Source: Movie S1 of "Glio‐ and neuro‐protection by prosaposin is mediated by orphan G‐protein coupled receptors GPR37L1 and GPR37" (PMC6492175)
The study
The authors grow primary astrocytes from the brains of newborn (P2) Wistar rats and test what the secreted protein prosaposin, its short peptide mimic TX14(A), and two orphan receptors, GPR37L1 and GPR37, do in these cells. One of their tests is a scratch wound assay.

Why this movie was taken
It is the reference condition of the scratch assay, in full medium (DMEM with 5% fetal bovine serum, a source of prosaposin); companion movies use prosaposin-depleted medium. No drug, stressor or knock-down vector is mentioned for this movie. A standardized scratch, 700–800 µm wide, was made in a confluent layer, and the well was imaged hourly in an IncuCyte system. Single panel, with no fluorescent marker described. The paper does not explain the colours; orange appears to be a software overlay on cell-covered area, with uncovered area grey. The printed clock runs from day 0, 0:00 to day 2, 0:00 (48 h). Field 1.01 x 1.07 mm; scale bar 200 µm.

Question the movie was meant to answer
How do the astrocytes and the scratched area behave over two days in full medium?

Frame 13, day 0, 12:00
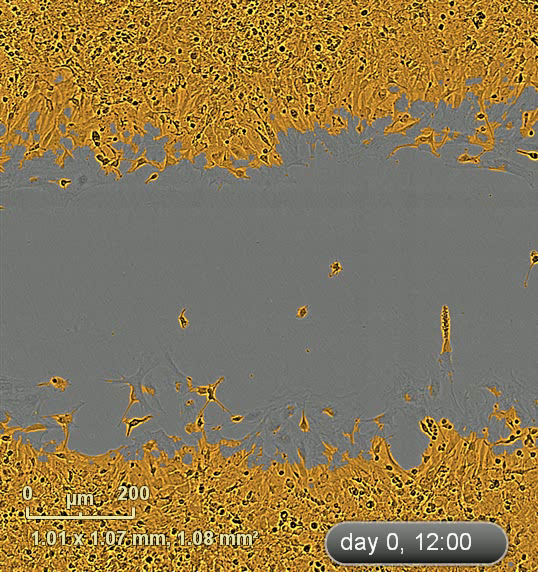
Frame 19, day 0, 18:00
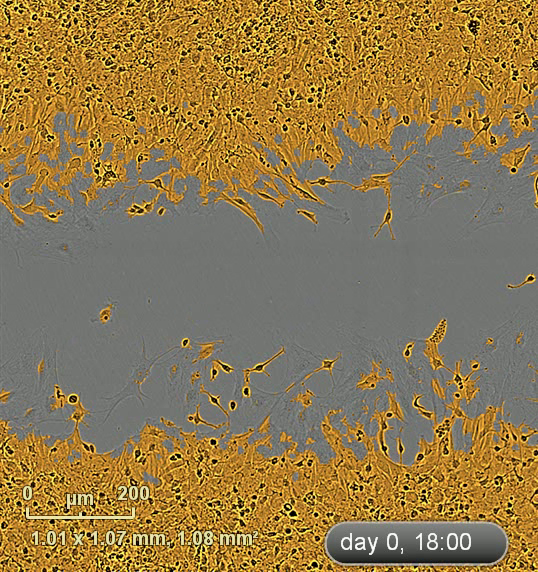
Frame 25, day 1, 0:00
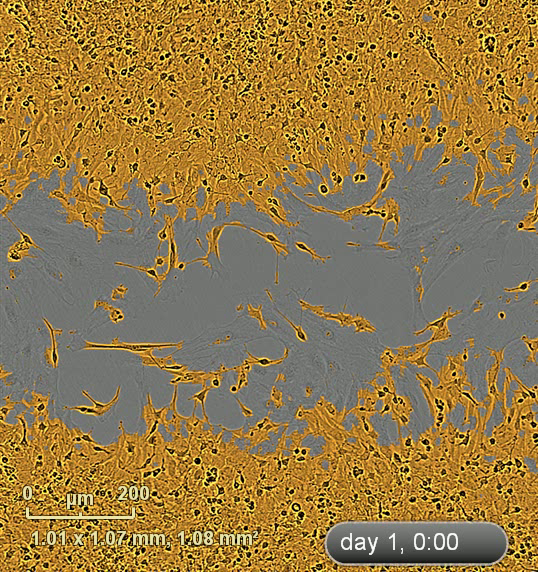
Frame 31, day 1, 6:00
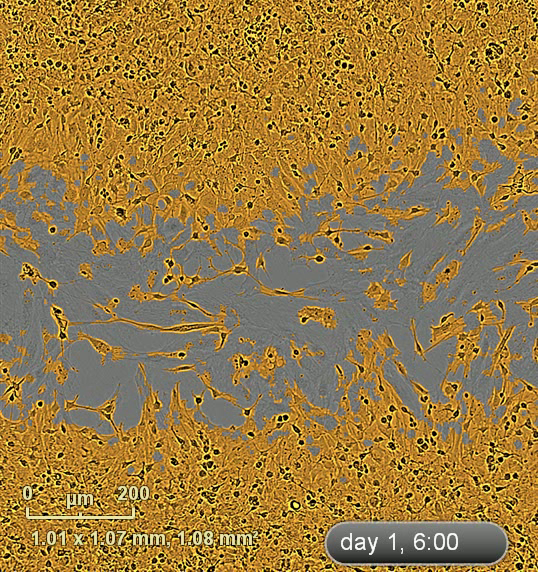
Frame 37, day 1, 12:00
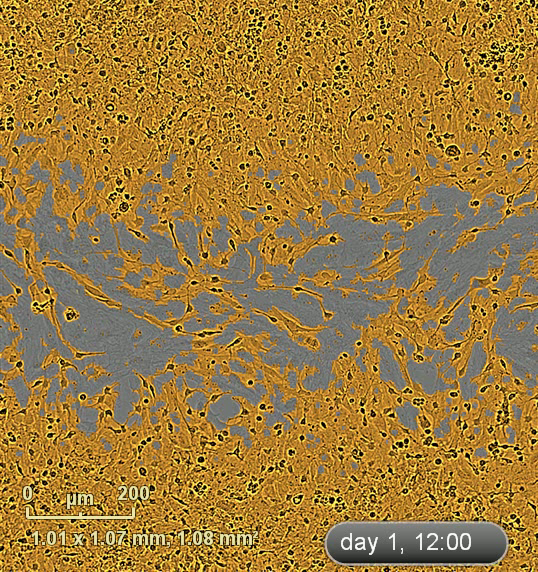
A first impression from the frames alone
Flat cells and compact cells appear to repopulate the wound as two uncoupled populations, with the compact population lagging. Seen: by 10:00-12:00 flat, barely contrasted cells run far ahead of the lower dense margin, which hardly moves for many hours. Later the wound is spanned by thin cells long before compact dark bodies become common there, and at 48 h these bodies are still sparse in mid-wound. Behind the upper front there is also a zone of elongated cells poor in compact bodies. Inference: the confluent culture may be two layers, flat astrocytes under small process-bearing or rounded cells, and the scratch reveals different motility. A 'closure' score based on overlay would then mix astrocyte spreading with arrival of a second population. Alternative: one population that is flat while migrating and compacts after crowding.

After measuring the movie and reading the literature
Thin cells fill wound before software counts them
In five of five scratch movies, very flat cells spread over the gap ahead of the area that the software colours as covered, and sparse compact cells become common in the middle only later; whether these are two cell types is untested.

What cannot be settled comes first: no marker or lineage data exist, so whether the flat and compact cells are two cell types is untested, and hourly frames cannot exclude that one becomes the other.

What is seen is a two-step closure. Very flat cells with faint borders leave both edges first. At 12 h the flat front at the lower edge has advanced about 190 um while the dense orange edge has moved 64 um; that edge is slow rather than still. Half the wound is covered at 13 h, whereas the software overlay reaches half at 23 h; at 30 h cover is 97% and overlay 64%. Compact dark bodies follow. In the central wound they number 88/mm2 at 30 h and 140 at 48 h, a quarter of the margin's 552, although near the old edge they have caught up. Flat cover leads overlay in five of five movies, one field each.

Two morphologies coexist: in both companion movies examined closely, compact or branched cells lie amid a pale sheet with its own faint nuclei. This resembles microglia on an astrocyte layer, and flasks were only 'mildly' shaken. 'Uncoupled' is not supported. Compact bodies stand beside flat cover more than area predicts, a measure biased by their own processes, and some compact cells precede the sheet on bare plastic.

The scoring concern is better supported. At 48 h the overlay fills 22% of the wound in prosaposin-depleted medium, but about 83% is covered (54-90% across thresholds; 15% baseline from debris and scratches), and 11% versus about 60% with knock-down (29-72%). In an unblinded check of 24 random grey points per movie, about 16 of 18 'thin' points were clearly cells in depleted medium and 13 of 18 in knock-down, so the latter is over-called. Published wound densities, about 25 and 30%, are lower than this cover, though the knock-down value also exceeds its overlay. Figure 3a paints most of the depleted wound as open at 48 h. Closure is truly slower there (half cover at 26 and 43 h versus 12-13 h), so the paper's direction stands; in these fields its size probably includes unscored flat cells.

At equal cover, overlay is lower in these two movies, but the difference shrinks with stricter thresholds and body counts overlap. Loss of a second population is therefore not supported.

Separate counting of glia in a scratch and low-contrast segmentation problems are known. New is their timing and extent here. Figures 3, 4, 5 and S6 do not show it. Deciding test: GFAP/Iba1/Olig2 with nuclei across replicate wounds, plus rescoring.

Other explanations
1. One population, flat when migrating, compact when crowded: explains general thickening. Against: both forms coexist in sparse wounds. No clear conversion in one region over nine frames, but hourly sampling and one region make that weak. 0.35 as main cause of compact bodies.
2. Mitotic, dying or debris cells: some round bodies stay for hours; others crawl with processes. 0.15 as main cause.
3. Segmentation artefact: sets the overlay boundary, since grey is not empty. Texture just outside the overlay is similar in 5 of 5 movies (median 17.1-18.8), so overlay rules look alike across movies. Contrast drift: PDM central zone reads 0.08 for 0-18 h before rising to 0.62, against drift. Plate scratches/debris give PDM a baseline of 0.15 at hour 0.
4. Flat cells are fibroblast/meningeal contaminants: not excluded, 0.15.

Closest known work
Nearest: PMC9462431 (opened, passages): scratched mouse cortical astrocyte-microglia cultures (16-20% microglia), OX42 and GFAP cells counted separately in gap and border at 24/48 h. Same: compact and flat glia repopulate a gap as separately countable types. Differs: known mixture, fixed. Left as new: hourly timing in a nominal astrocyte culture, and the gap between overlay and flat cover in this dataset.
PMC7037200 (opened, passages): live scratch, astrocytes vs astrocyte-microglia cocultures; microglia alone did not change closure. No thin/compact split in passages read.
PMC8019997 (opened, passages): newborn-rat cultures, microglia shaken off an astrocyte layer. No wound.
PMC7991799 (opened, passages): wound segmentation needs other settings for low-contrast 3T3 and primary fibroblasts. No glia.
PMC3866173 (not opened, abstract): low-contrast segmentation of human astrocytes in phase movies, motivated by scratch wounds.

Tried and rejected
First wound mask gave ~1070 um (border error), zones void; redone, 737-788 um. Thin-patch correlation for motility: too low (0.23-0.34) and contaminated by plate scratches. Body persistence (46-54% have a body within 10 um next hour) does not discriminate cell types. Selective loss of a second population in PDM/knock-down: not supported, densities overlap. Conversion sought in one region: none clear, weak test. Hand check was not blind.

